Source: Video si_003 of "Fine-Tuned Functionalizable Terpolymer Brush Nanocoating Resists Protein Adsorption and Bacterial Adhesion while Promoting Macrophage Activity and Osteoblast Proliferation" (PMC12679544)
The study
The authors grow thin polymer brush coatings of different monomer composition on glass and other substrates, and test how proteins, bacteria, macrophages and bone-like cells interact with them.

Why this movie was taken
It is one of three matching movies, each on a different surface (noncoated glass, a two-monomer brush, a three-monomer brush). This one is the two-monomer brush pHP(97)SB(3), 97 mol % HPMAA and 3 mol % SBMAA, on glass. Staphylococcus epidermidis were first allowed to adhere for 15 min, to mimic contamination during surgery; J774A.1 mouse macrophages (called monocytes in the methods) were then introduced into the microfluidic chamber in serum-containing culture medium at 37 °C. Bright-field, 40× objective, no fluorescent marker, single panel. One image per min for 120 min (121 frames). No clock, labels or scale bar are visible in the first and last frames; pixel size is not given.

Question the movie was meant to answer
What shape do the macrophages take on this surface, do they move, and how do they interact with the bacteria over 120 min?

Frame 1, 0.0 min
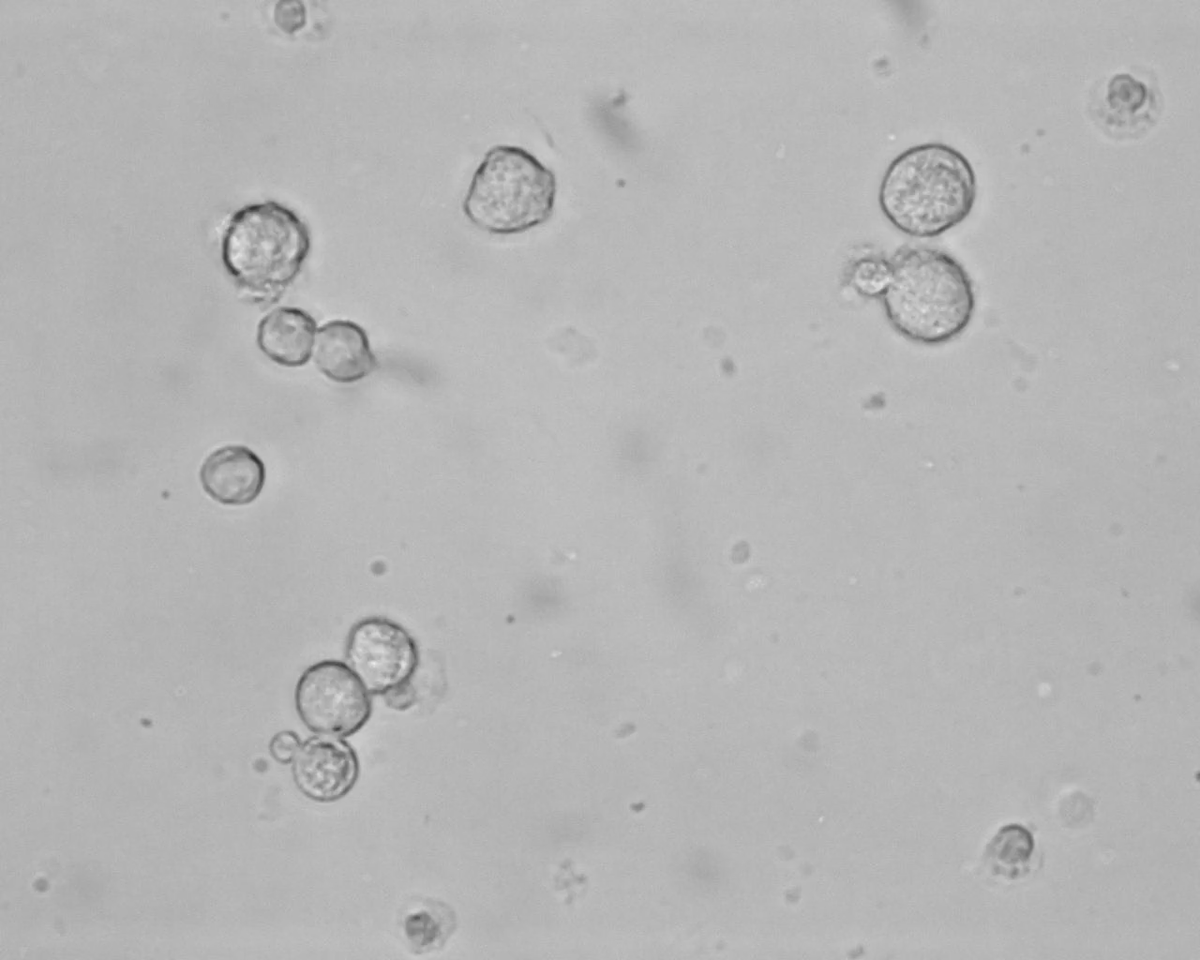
The system is a small contest at a surface: J774A.1 macrophages meet *Staphylococcus epidermidis* on a hydrated, nonionic and zwitterionic polymer brush. On ordinary glass, macrophages usually grip adsorbed serum proteins through integrins, then polymerise actin into lamellipodia and filopodia that spread the cell, pull it along and find bacteria. Complement or antibody on the bacteria, and receptors for their wall components, then trigger engulfment. Brushes of this kind generally resist protein adsorption, so they may deny the macrophage its foothold. The movie asks whether the cells can still spread, crawl and clear bacteria.

At the start the macrophages are barely engaged with the surface. Most are near-spherical with smooth, sharp outlines and no flat lamella, singly or in contact with one another, as expected of freshly introduced cells, so roundness cannot yet be credited to the brush. One cell is angular and another has a ruffled fringe on one side, suggesting active cortical actin. Small rounded protrusions beside a few cells could be blebs or attached fragments. Several shrunken, dense bodies in pale halos are probably dying cells. The scattered tiny specks may include staphylococci, but without a marker I cannot separate them from debris, and no uptake can be judged yet.

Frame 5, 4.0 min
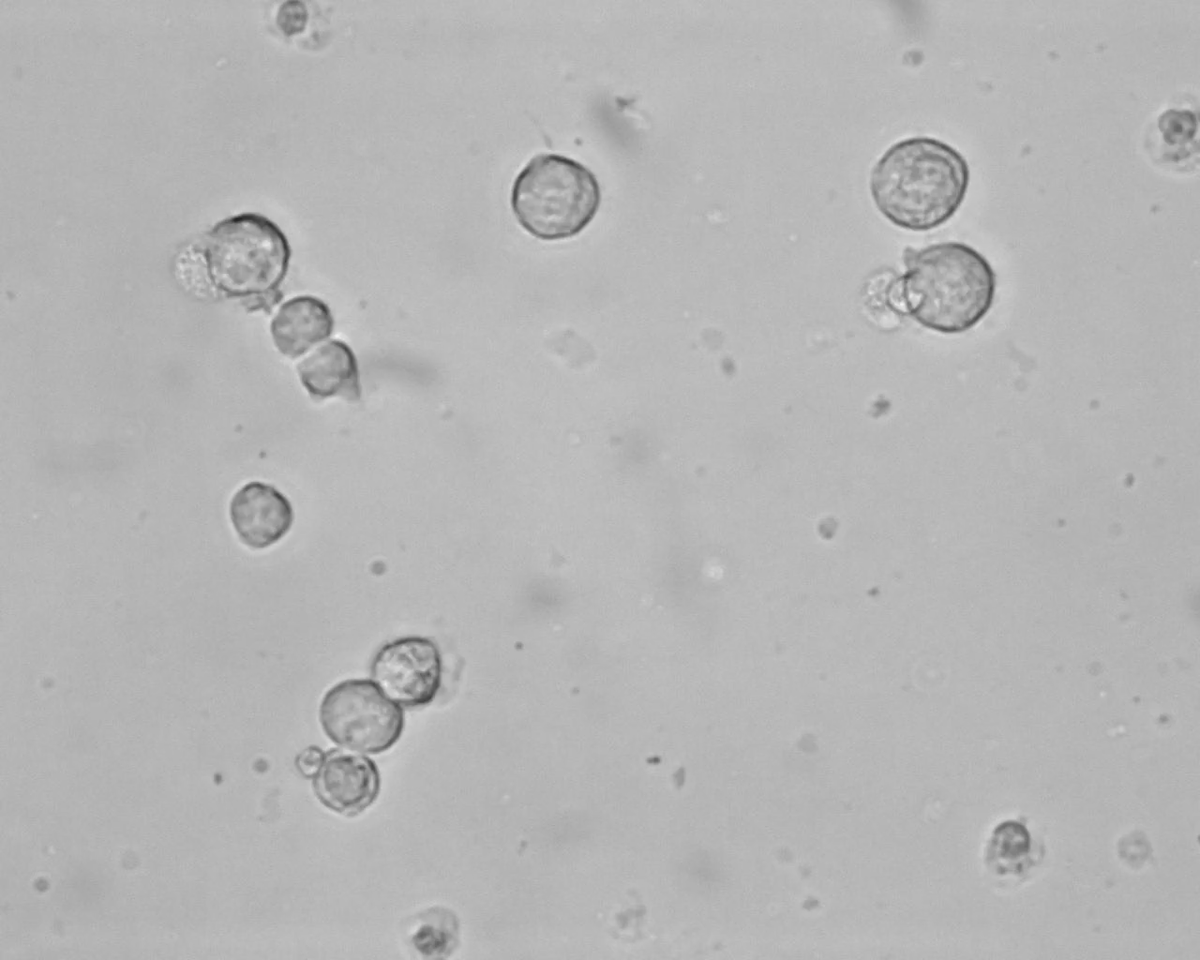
The macrophages stay rounded but mobile, so their hold on the brush is still weak. Over 4 min most shift by up to about half a cell diameter, and the lone small cell by about three-quarters, without flattening or forming a broad lamella. The trio moves together, while the small pair pivots about its contact, suggesting these cells hold each other more firmly than they hold the surface. One shrunken, probably dying body also travels, so passive drift or rolling likely contributes, although the differing directions argue against uniform flow alone.

The cortex is nevertheless active: the isolated large cell forms a blunt corner, then rounds up again, and one cell of the pair ends with a short pointed projection. Probably actomyosin keeps reshaping these cells, but their protrusions gain no lasting anchorage.

The large cell near the pair shows a growing pale, granular lobe on its far side. It could be a bleb or an attached remnant, which makes my earlier reading of its fringe as ruffling less certain. A dark speck shows inside the outline of the trio's middle cell at 2 to 3 min and fades by 4 min. It could be a bacterium already taken up or stuck to the cell, or a granule, so uptake is unproven.

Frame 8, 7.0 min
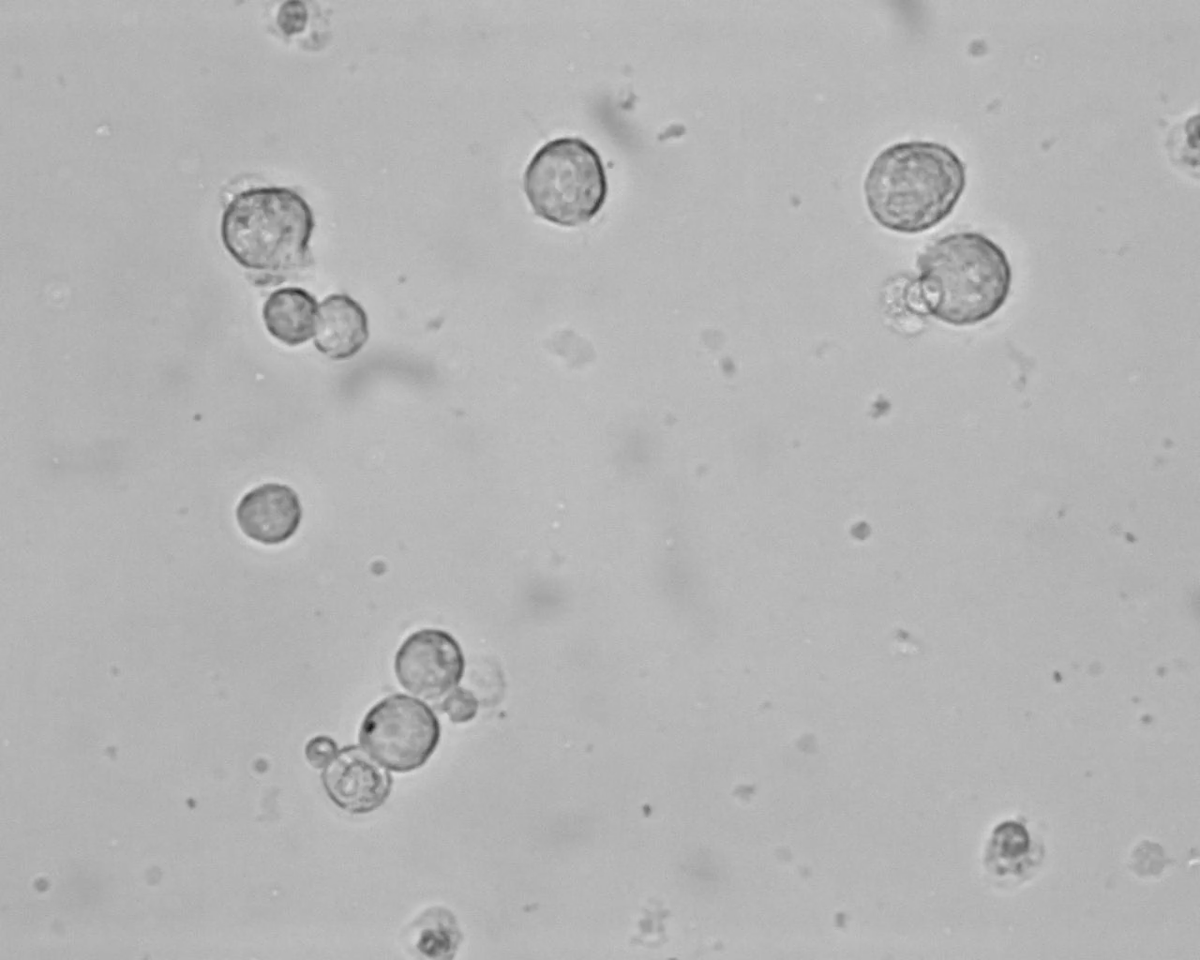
The macrophages keep remodelling their cortex without turning that activity into spreading: after 7 min none has a broad, flat lamella. The pair's pointed projection is gone by 5 min, and both cells round up while swinging about their shared contact. The trio also travels together, by roughly half a cell diameter. Three shrunken bodies stay nearly fixed, which rules out stage drift as the cause, while a fourth drifts steadily toward the edge of the field. Active shape change, rolling on weak contacts, or slow drift of loosely held cells could all move them.

The large cell's pale lobe shrinks and shifts around its margin, so my growing-lobe description no longer holds. A retracting bleb, or an attached fragment carried by a turning cell, would fit; a remnant fixed to the brush would not. A small rounded body becomes distinct beside the trio's upper cell by 6 min, origin uncertain.

The dark speck on or in the trio's middle cell is back at 5 min, absent at 6 and visible elsewhere on the cell at 7. A particle carried by a turning cell in and out of focus would do this, and so would a granule, so it is not evidence of engulfment.

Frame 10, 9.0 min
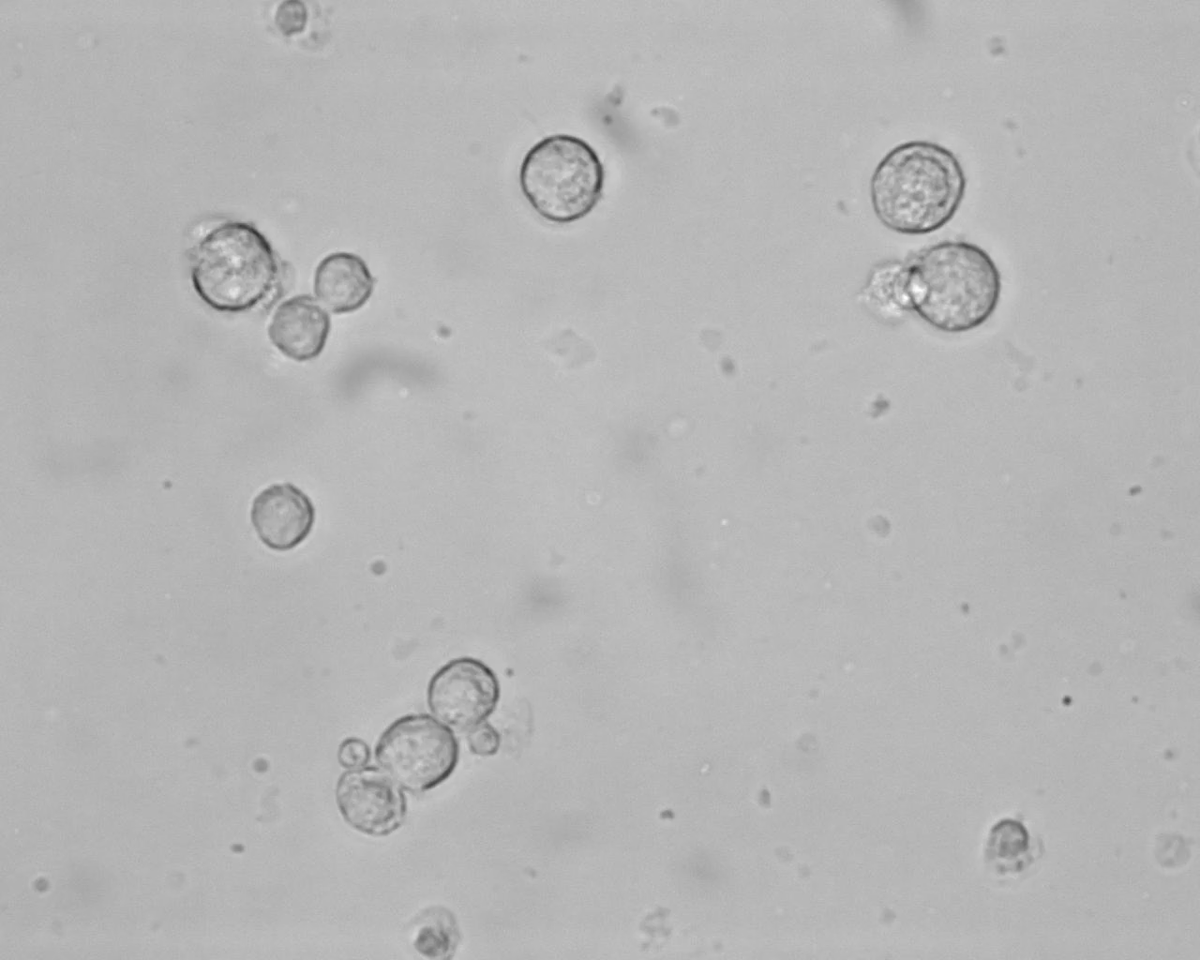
The macrophages still shift and turn without spreading: none lays down a lamella, and the large cell, upper central cell and upper cell of the far pair all lose their angular or oval outlines and become rounder. Probably cortical tension is restoring a sphere because adhesion is too weak to hold a protrusion.

Cell-cell contact again outlasts cell-surface contact. In the small pair, one cell swings around its partner, mostly between 7 and 8 min, then shows a tiny point on its outer edge by 9 min. The trio and its two small bodies move together, while the large cell moves about half a diameter in another direction, still carrying pale material on two sides. This favours attached fragments or persistent blebs over the brief bleb I suggested.

Several free bodies drift roughly the trio's way while other specks stay put, so passive transport may contribute. The dark speck on the middle cell is gone at 8 and 9 min, giving no sign of engulfment.

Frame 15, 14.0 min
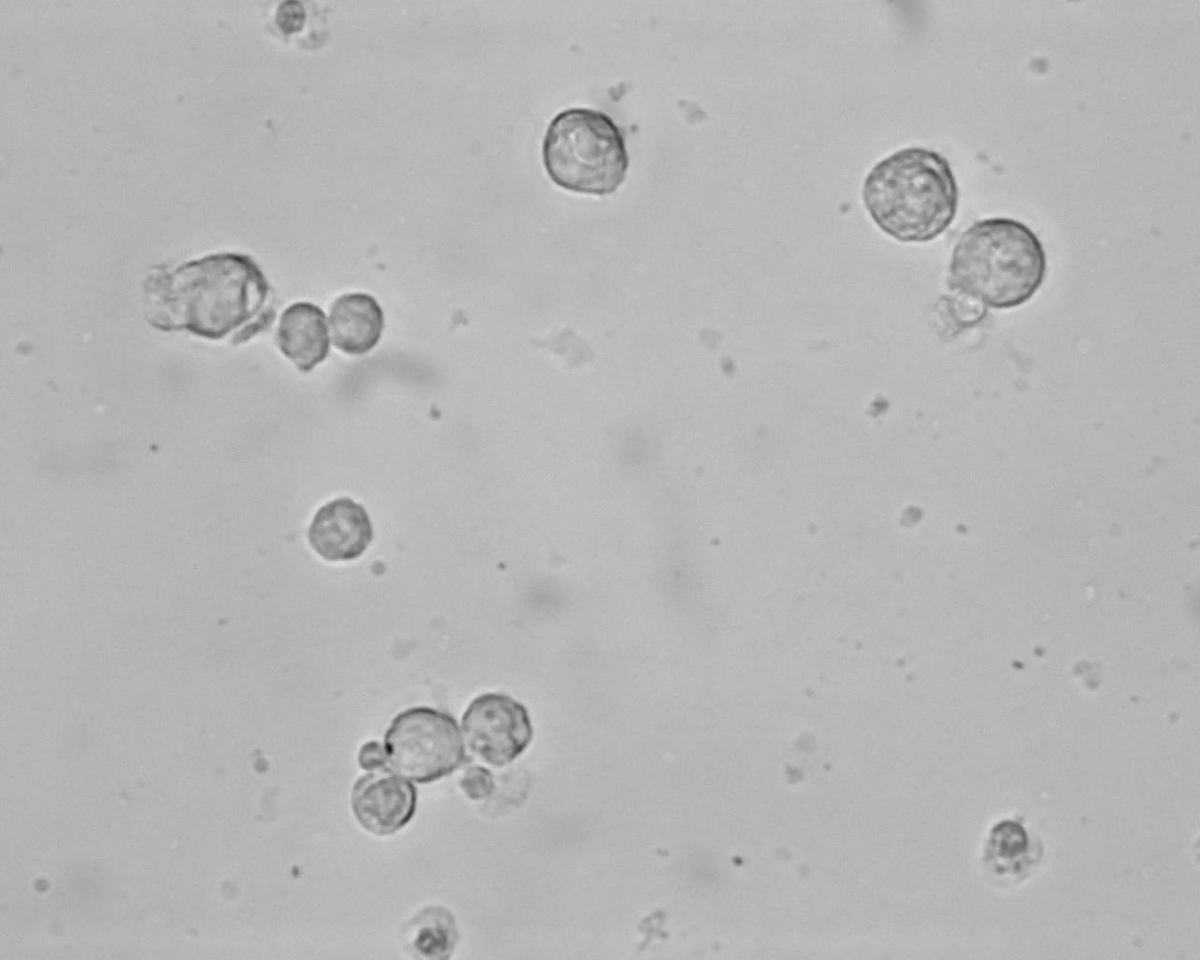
The large cell beside the small pair begins to polarise. It is round until about 11 min, then lengthens and tapers toward its granular pale lobe while its body shifts that way. This shared deformation favours an actin-driven protrusion or pulled membrane on that side over the passive fragment I preferred, although the material on its other side may still be attached debris.

Other cells show that rounding was temporary. The upper central cell becomes angular, and the small pair loses one point by 12 min before the partner grows another at 13 to 14 min. The lone small cell travels about one diameter, mostly after 11 min, without flattening, so it may be crawling weakly or drifting. In the far pair, one cell swings quickly around its neighbour in the last minute, its pale material turning with it.

A dark speck stays on the edge of the trio's middle cell from 11 to 14 min and moves with it. It could be a captured staphylococcus, but engulfment is not visible.

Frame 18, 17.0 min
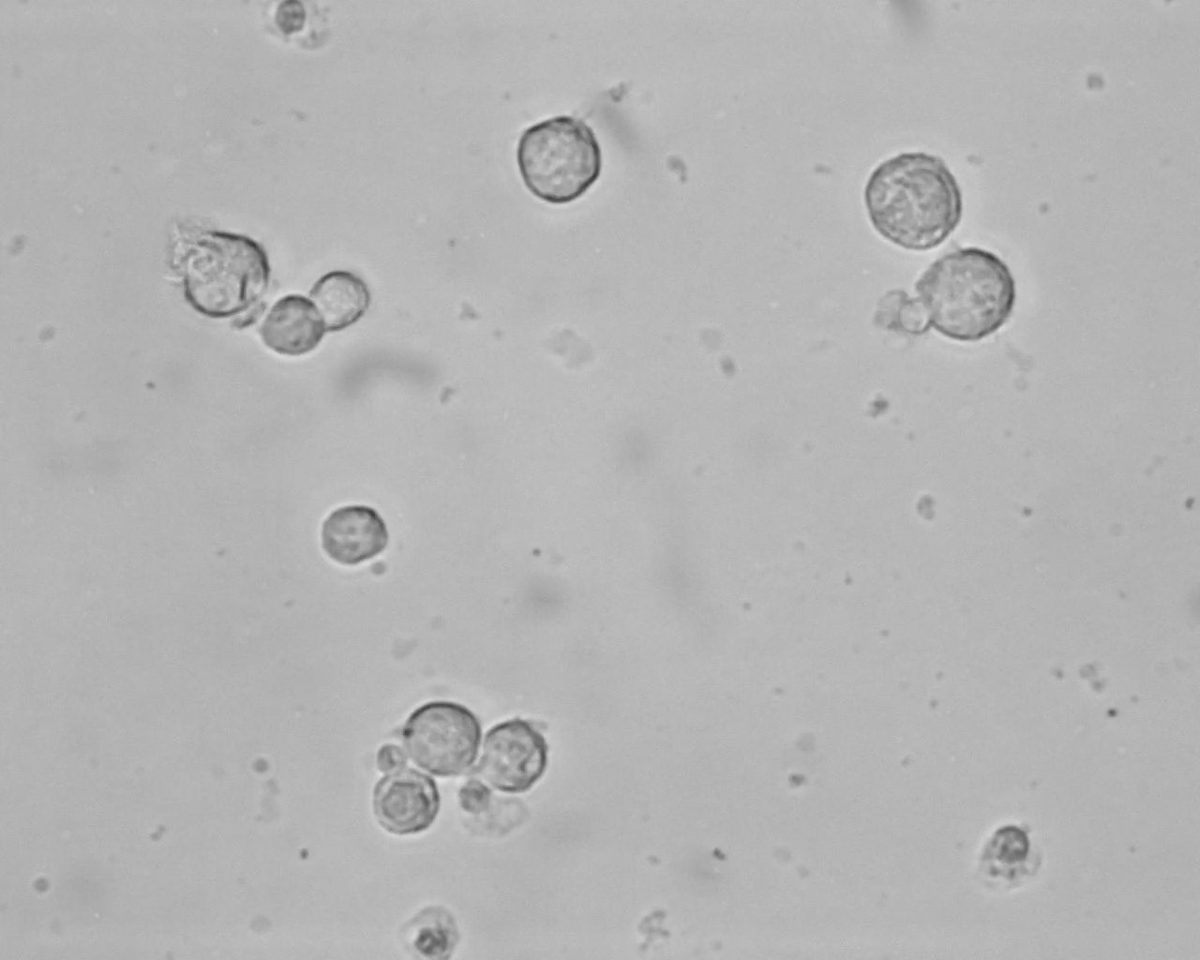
The large cell's polarity proves transient. It stays drawn out toward its granular lobe at 15 min, but by 17 min it has rounded up and the lobe sits farther round its margin. The cell may have pulled in a protrusion that found no anchorage, or simply turned with attached membrane, so my note at 14 min leaned too far toward directed extension.

The small pair shows how loose the surface hold is. The pointed cell loses its tip by 16 min while its partner swings to one side, overlaps it, then swings to the other. The partner's overlap and paler look suggest that it sits at a different height, perhaps held mainly by its neighbour. In the far pair, one cell keeps pivoting with its vesicle-like cargo, while several shrunken bodies stay fixed.

The upper central cell becomes oval with a small point at 16 min, then rounds up within a minute. The trio's edge speck is not clear in every frame, so bacterial capture remains unproven.

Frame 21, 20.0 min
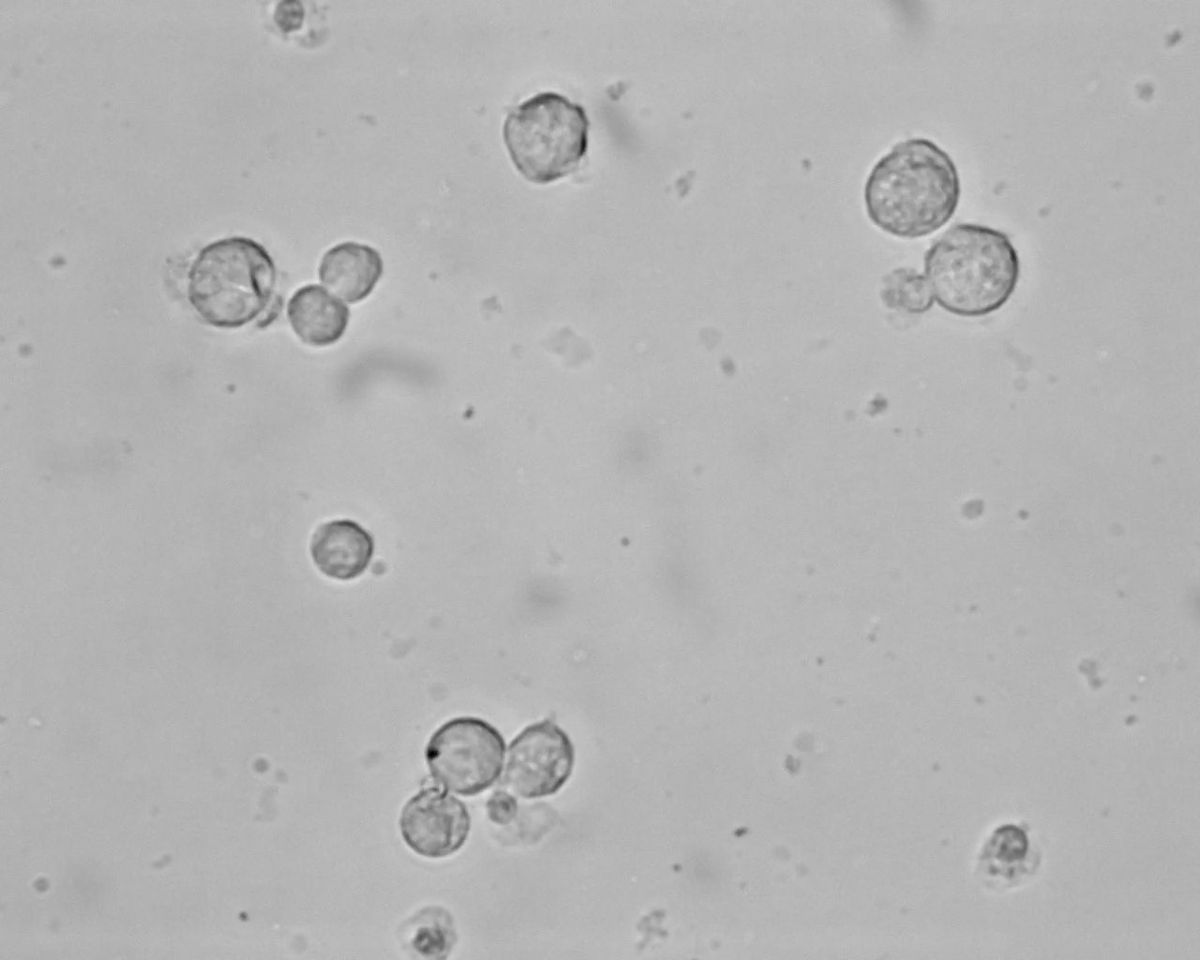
The macrophages still deform without spreading, but one now offers the strongest hint of particle capture so far. The dark speck on the trio's middle cell sits on its edge at 17 min, then by 19 to 20 min is darker and just inside the outline, travelling with the cell. This could be early uptake of a staphylococcus or small cluster, but a particle above or below the cell, or a granule, would look similar. The small body between this cell and its lower neighbour is reduced to a pale, curled remnant by 19 to 20 min, perhaps displaced or compressed; ingestion is unproven.

The small pair's partner swings round and loses its pale look between 17 and 18 min, consistent with settling nearer the plane of its neighbour. Its small bleb at 18 min is gone by 20 min.

The upper central cell becomes angular with short edge projections, again without a lamella, while the large cell stays round and its granular lobe shrinks, suggesting retraction or turning out of view.

